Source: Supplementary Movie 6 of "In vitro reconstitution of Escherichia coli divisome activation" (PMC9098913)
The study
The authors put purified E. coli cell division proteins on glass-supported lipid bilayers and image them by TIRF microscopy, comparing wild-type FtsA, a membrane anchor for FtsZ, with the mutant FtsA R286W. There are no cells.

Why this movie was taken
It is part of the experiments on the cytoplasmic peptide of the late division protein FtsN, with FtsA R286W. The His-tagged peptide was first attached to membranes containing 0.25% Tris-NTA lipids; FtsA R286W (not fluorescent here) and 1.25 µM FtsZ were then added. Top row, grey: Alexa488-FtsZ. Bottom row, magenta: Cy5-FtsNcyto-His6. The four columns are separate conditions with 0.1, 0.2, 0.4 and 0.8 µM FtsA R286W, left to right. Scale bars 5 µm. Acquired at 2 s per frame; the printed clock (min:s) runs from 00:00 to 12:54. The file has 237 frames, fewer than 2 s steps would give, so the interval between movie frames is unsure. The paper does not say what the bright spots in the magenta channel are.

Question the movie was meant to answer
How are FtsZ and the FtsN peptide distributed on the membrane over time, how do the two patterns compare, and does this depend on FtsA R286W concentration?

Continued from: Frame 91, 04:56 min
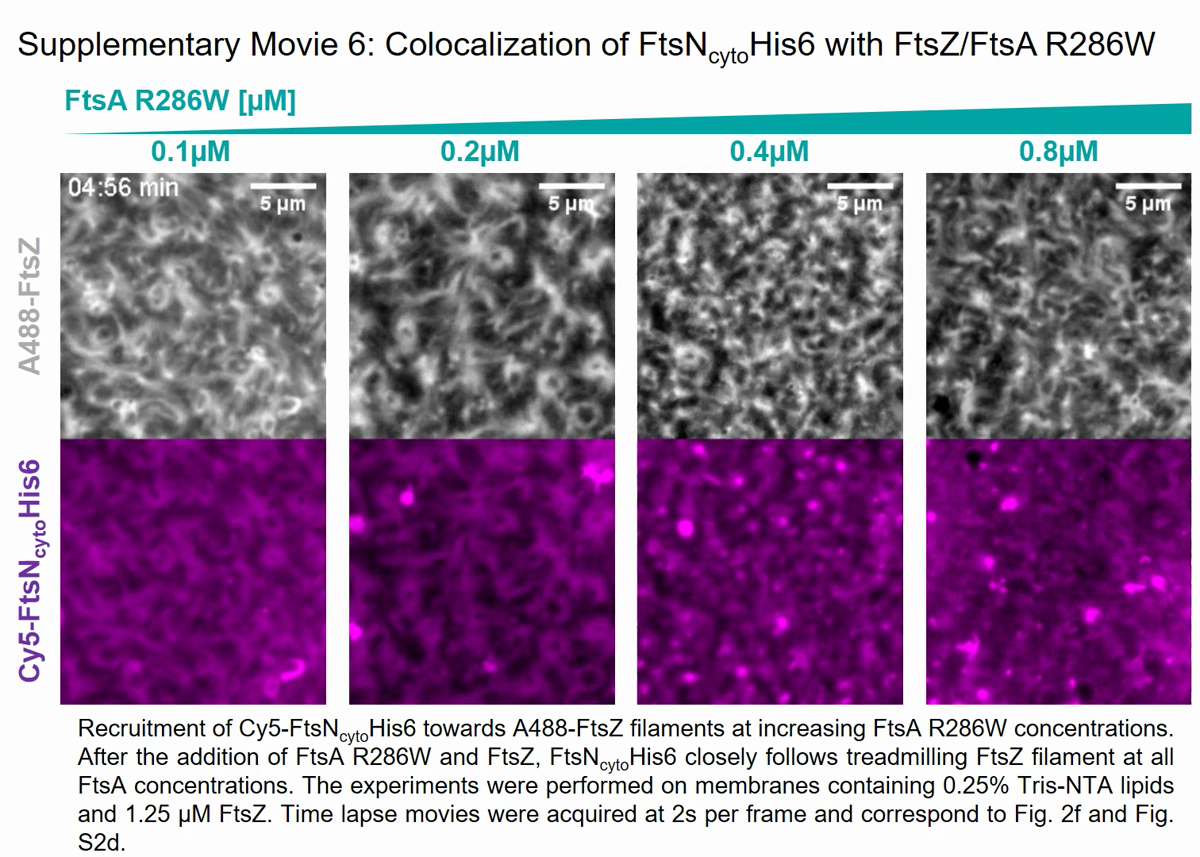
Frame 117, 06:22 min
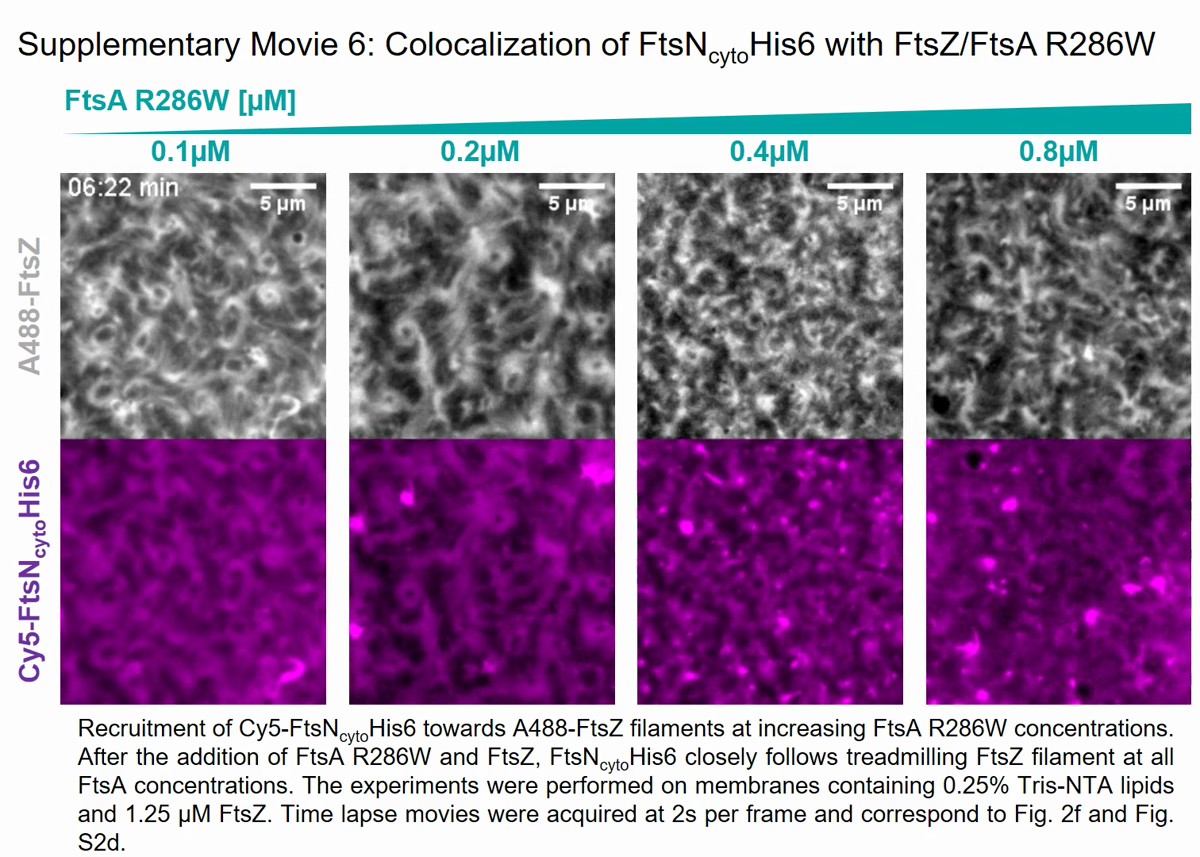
FtsZ keeps rebuilding its bundles, and Cy5-FtsNcyto reproduces individual structures. At 0.2 µM FtsA R286W the junction of 4:56 condenses into a brighter knot, while strands elsewhere rearrange over tens of seconds. A small ring that already stood at 4:56 gains a tail: a new strand forms below it from about 5:40 and joins it, giving a hooked bundle with a ring at its head by 6:22. The peptide shows the same ring, tail and knot, while its bright bodies stay fixed. Mobile peptide probably binds FtsA along new bundles and leaves as old ones break up. The peptide's lower contrast suggests that much of it remains unbound between strands.

At 0.1 µM FtsZ loops multiply modestly, and the peptide mesh includes matching rings, one elongated ring near 5:40 being clear in both. At 0.4 µM FtsZ resolves into finer strands from about 5:26, but the peptide spots sharpen too, so shared refocusing explains much of this, and some of the earlier coarsening was probably blur. At 0.8 µM strands reposition gradually while a branched cluster persists, with fainter peptide in the same pattern.

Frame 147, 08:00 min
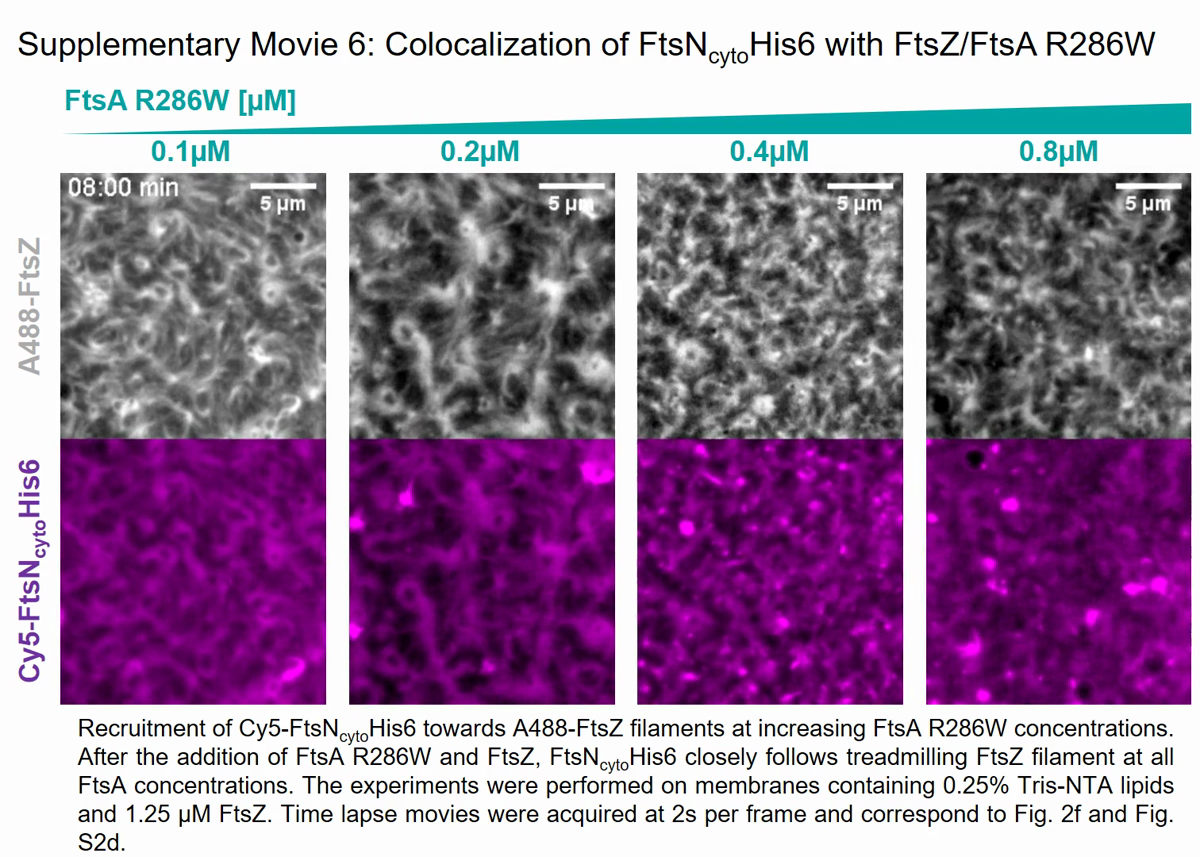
FtsZ bundles at 0.2 µM FtsA R286W are now outliving the strands around them. The hooked loop and bright knot seen at 6:22 are still recognisable at 8:00, about 100 s later, while finer strands between them rearrange and the knot puts out clearer branches. These are not stalled filaments throughout: on a ring about 1.7 µm across beside another bundle, bright patches travel around the circumference at roughly 50 nm/s, comparable with the 34 nm/s of treadmilling FtsZ rings elsewhere (PMC5979038). Cy5-FtsNcyto circles this ring in the same direction, though its signal there is weaker, and it keeps the matching hook and branches. Recruitment is therefore sustained while filaments move, although exchange of single peptides cannot be seen.

At 0.1 µM some of FtsZ's rounded loops give way to finer, longer curved strands, and the peptide mesh becomes more thread-like with them. A bright curl in both channels there changes shape and becomes a compact streak in the peptide channel; it may be a flexible membrane tubule rather than a filament bundle.

At 0.4 µM FtsZ repositions and the peptide follows within a similar mesh. At 0.8 µM strands rearrange over fainter but still matching peptide texture.

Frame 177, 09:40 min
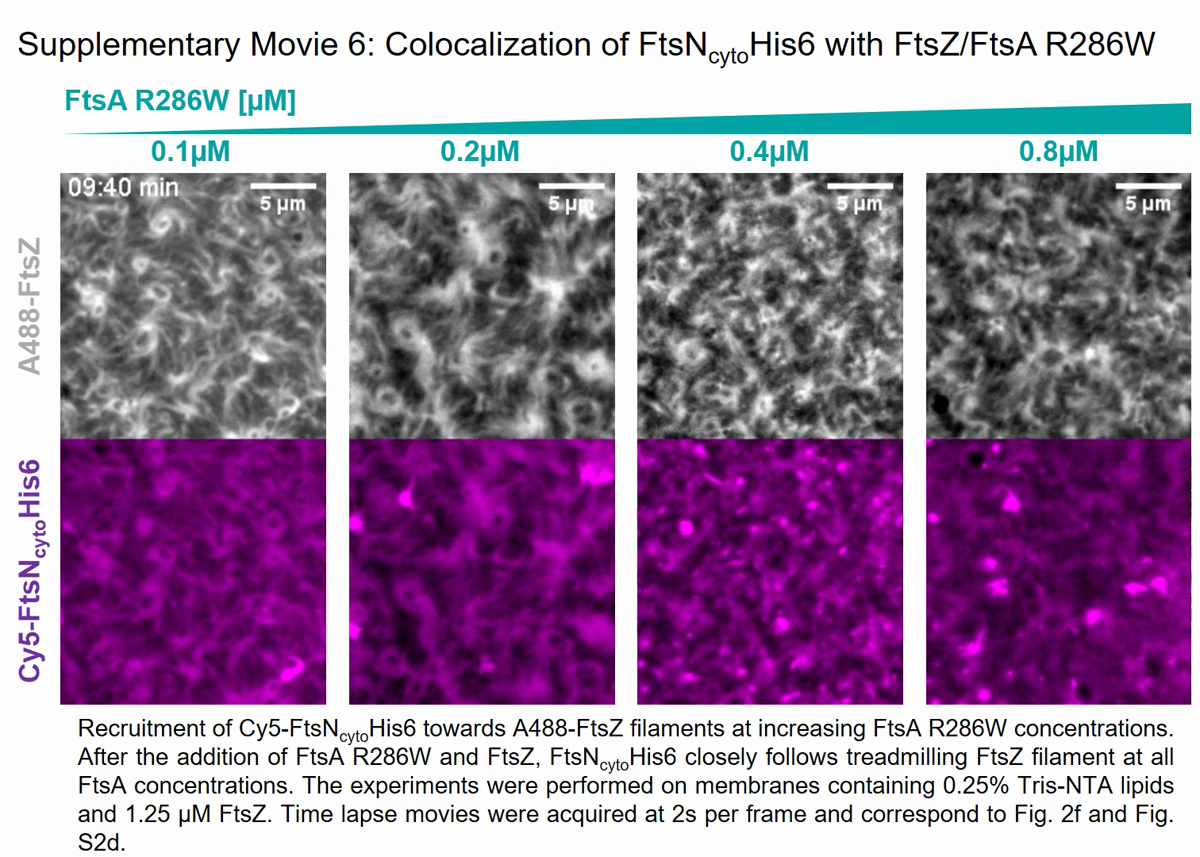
FtsZ is drawing more of its filaments into compact centres, small rings and radiating clusters, while the network between them keeps turning over. At 0.2 µM FtsA R286W the hooked loop survives another 100 s. The bright knot becomes a star with fine strands fanning from it by about 8:50, and rings one to two microns across become clearer nearby. Patches still circle the ring beside the neighbouring bundle at about 40 nm/s in both FtsZ and Cy5-FtsNcyto. Treadmilling of aligned, curved filaments is the simplest cause, and the peptide travels with them because it binds FtsA there.

At 0.8 µM FtsZ strands gather from about 8:50 into a cluster radiating around a darker centre, which lasts to 9:40. The peptide repeats its arch and some of its rays only faintly, beside much brighter bodies; over the whole membrane the two patterns still match well (correlation just under 0.8).

At 0.1 µM FtsZ sharpens into thin strands with small swirls that the peptide also shows, so the loss of loops noted at 8:00 was temporary. At 0.4 µM FtsZ strands mainly reposition, and the peptide pattern moves with them.

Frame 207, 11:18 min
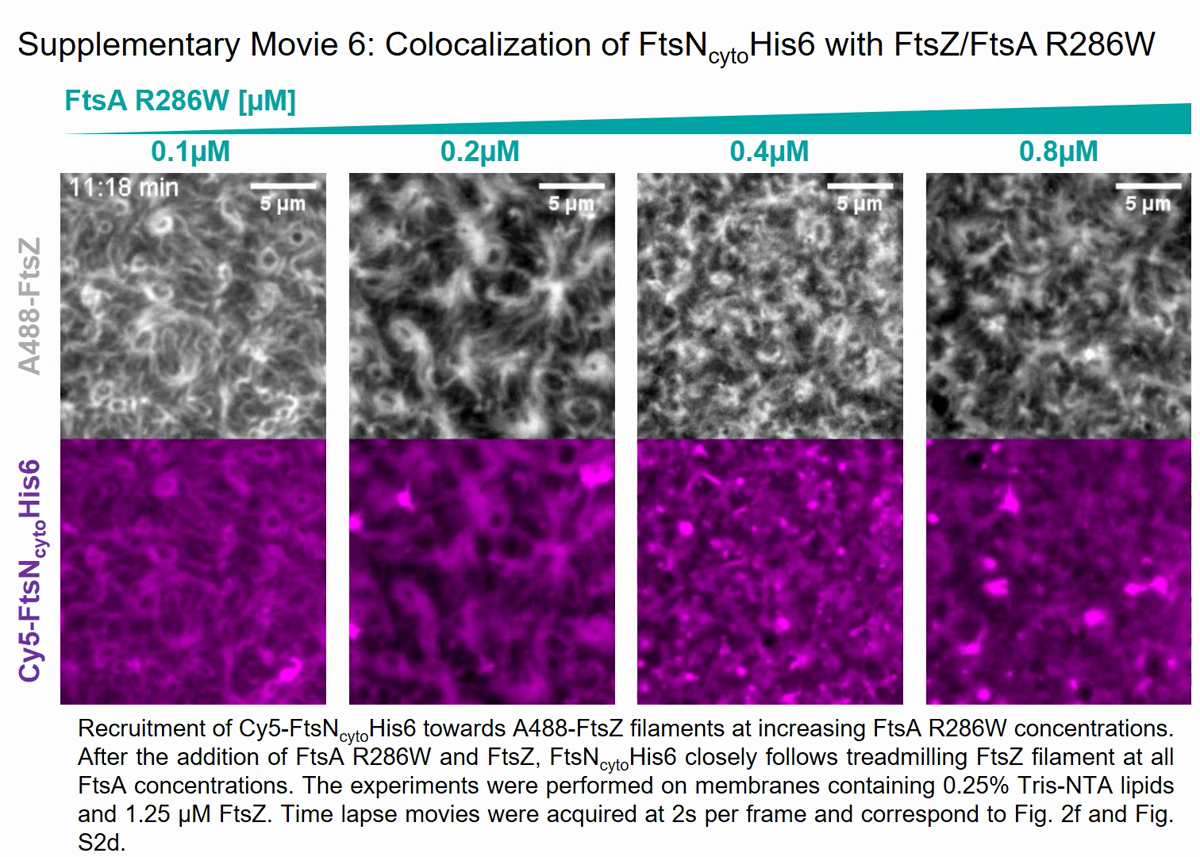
FtsZ structures now differ clearly in persistence: some bundle centres hold while others loosen. At 0.2 µM FtsA R286W the star keeps its position for the whole 98 s and the hooked loop also survives, while fine strands between them shift and some dark gaps deepen. The ring at the hook's head rotates at about 20 nm/s and the ring beside the neighbouring bundle at nearly 40 nm/s, in the same sense, and Cy5-FtsNcyto rotates with both. These rings therefore persist with filaments moving through them. The star shows no consistent circulation, so its turnover remains unknown.

At 0.1 µM FtsZ curls into more rings and, by 11:18, a swirl several microns wide. The peptide shows matching rings and a fainter copy of the swirl, so even the least anchor recruits it to newly formed structures.

At 0.8 µM the strands radiating from the FtsZ cluster loosen after about 10:12, though part of its rim around the dark centre is still recognisable at 11:18. The peptide texture there stays weak beside fixed bright bodies but matches the FtsZ mesh. At 0.4 µM FtsZ strands reposition within a similar fine mesh, and the peptide follows.

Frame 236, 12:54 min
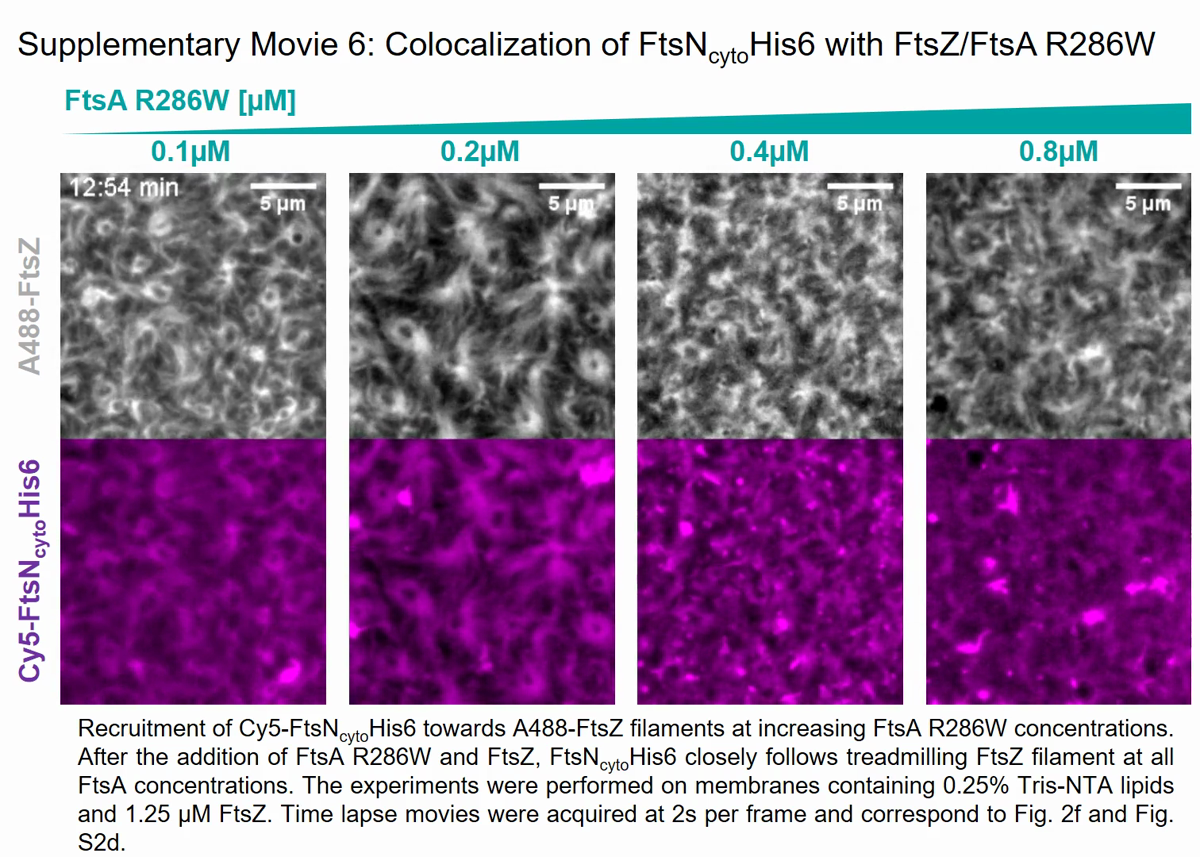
FtsZ at 0.2 µM FtsA R286W keeps its rings turning as the bundles around them change. The long-lived hook loses length from its tail while the dark-centred ring at its head persists and rotates at about 30 nm/s; another ring nearby turns in the same sense at a similar speed. The star stays in place with strands streaming from it. Cy5-FtsNcyto keeps the same rings and star and circles the rings with FtsZ, so recruited peptide follows both the fast treadmilling and this slow remodelling.

At 0.1 µM the large FtsZ swirl loosens gradually while smaller rings last. The peptide matches them until about 12:38, then blurs along with its bright curl; FtsZ abruptly sharpens in the same seconds, so a focus shift is likelier than peptide release.

At 0.4 µM strands reposition. At 0.8 µM FtsZ becomes more even and less contrasted, while peptide texture stays weak but matched.

Overall, even 0.1 µM FtsA R286W suffices for close co-patterning, and eightfold more does not abolish it. The match that is easiest to see, at 0.2 µM, reflects its coarser bundles as well as recruitment.

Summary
FtsA R286W ties FtsZ filaments to the membrane and binds the FtsN tail, so mobile peptide can gather wherever filaments lie. At 0:00 Cy5-FtsNcyto is a haze with bright bodies, and FtsZ shows no pattern. Until about 0:46 the membrane is out of view; the edge arc at 0.2 µM also appears in the wild-type FtsA movie and is probably stray light. Between 0:46 and 0:56 FtsZ appears as a mesh on all four membranes, but focus returns then, so the start of assembly cannot be timed. Peptide already carries the same mesh, faintly. FtsZ then replaces its strands continually, losing about half its pattern in 50 s at first and much less later. At 0.2 µM it gathers into a junction by about 4:00, a knot and a hook with a ring at its head by 6:22, and a star by 8:50. From about 6:30 FtsZ patches circle rings there at roughly 20 to 50 nm/s, and peptide circles with them, as treadmilling would produce. At 0.1 µM FtsZ forms smaller loops and swirls. At 0.4 and 0.8 µM it mostly stays a finer, shifting mesh, apart from a radiating cluster at 0.8 µM that is clearest between about 8:50 and 10:12.

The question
The peptide takes on the FtsZ pattern strand by strand at every FtsA R286W concentration. Once in focus, and allowing for a fixed offset between channels, spatial correlation is about 0.9 at 0.1 and 0.2 µM and about 0.8 at 0.4 and 0.8 µM, against zero for displaced images. It follows changes as well as the average pattern. Contrast is lower than FtsZ's, so much peptide probably stays unbound between strands. The weaker look at 0.8 µM comes from bright bodies and display, not absence of recruitment. With 0.8 µM wild-type FtsA, by contrast, the peptide is almost even on an FtsZ mesh. Co-patterning therefore needs no more than 0.1 µM R286W and is not lost by 0.8 µM, but its strength cannot be ranked, because blur, bodies and bundle size differ. Single-peptide exchange is not visible here; the study's own single-molecule movie shows diffusing peptide that pauses briefly. A no-FtsA control remains missing.

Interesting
FtsZ makes its coarsest bundles, rings and star at 0.2 µM, where the texture grows from about 0.5 to 0.9 µm, not at the highest FtsA. Simulation and reconstitution elsewhere find rings at intermediate filament density and aligned, ring-poor layers when dense (PMC10709145), so anchor could act through filament density. With one field per condition my confidence is low. Replicate titrations, with filament density and length measured, would test it.

Two kinds of long-lived structure may differ in mechanism. Rings at 0.2 µM persist while patches move round them in one sense, so they are not stalled. The star outlasts its surroundings by minutes but shows no consistent circulation, so it may be a meeting point of opposed filaments or a static knot. Photobleaching recovery and single-molecule tracking of FtsZ and peptide, with a GTPase-deficient FtsZ for comparison, would separate these.

Some bright peptide bodies stay in place yet change shape: the curl at 0.1 µM compacts, and several at 0.8 µM look more elongated or angular by 12:54 than at 1:38. Similar bodies change shape with wild-type FtsA, so R286W is not required. Filaments or FtsA may deform attached vesicles or tubules. Confidence is low, since aggregates and focus remain possible. A lipid dye, with FtsA or FtsZ omitted in turn, would test this.

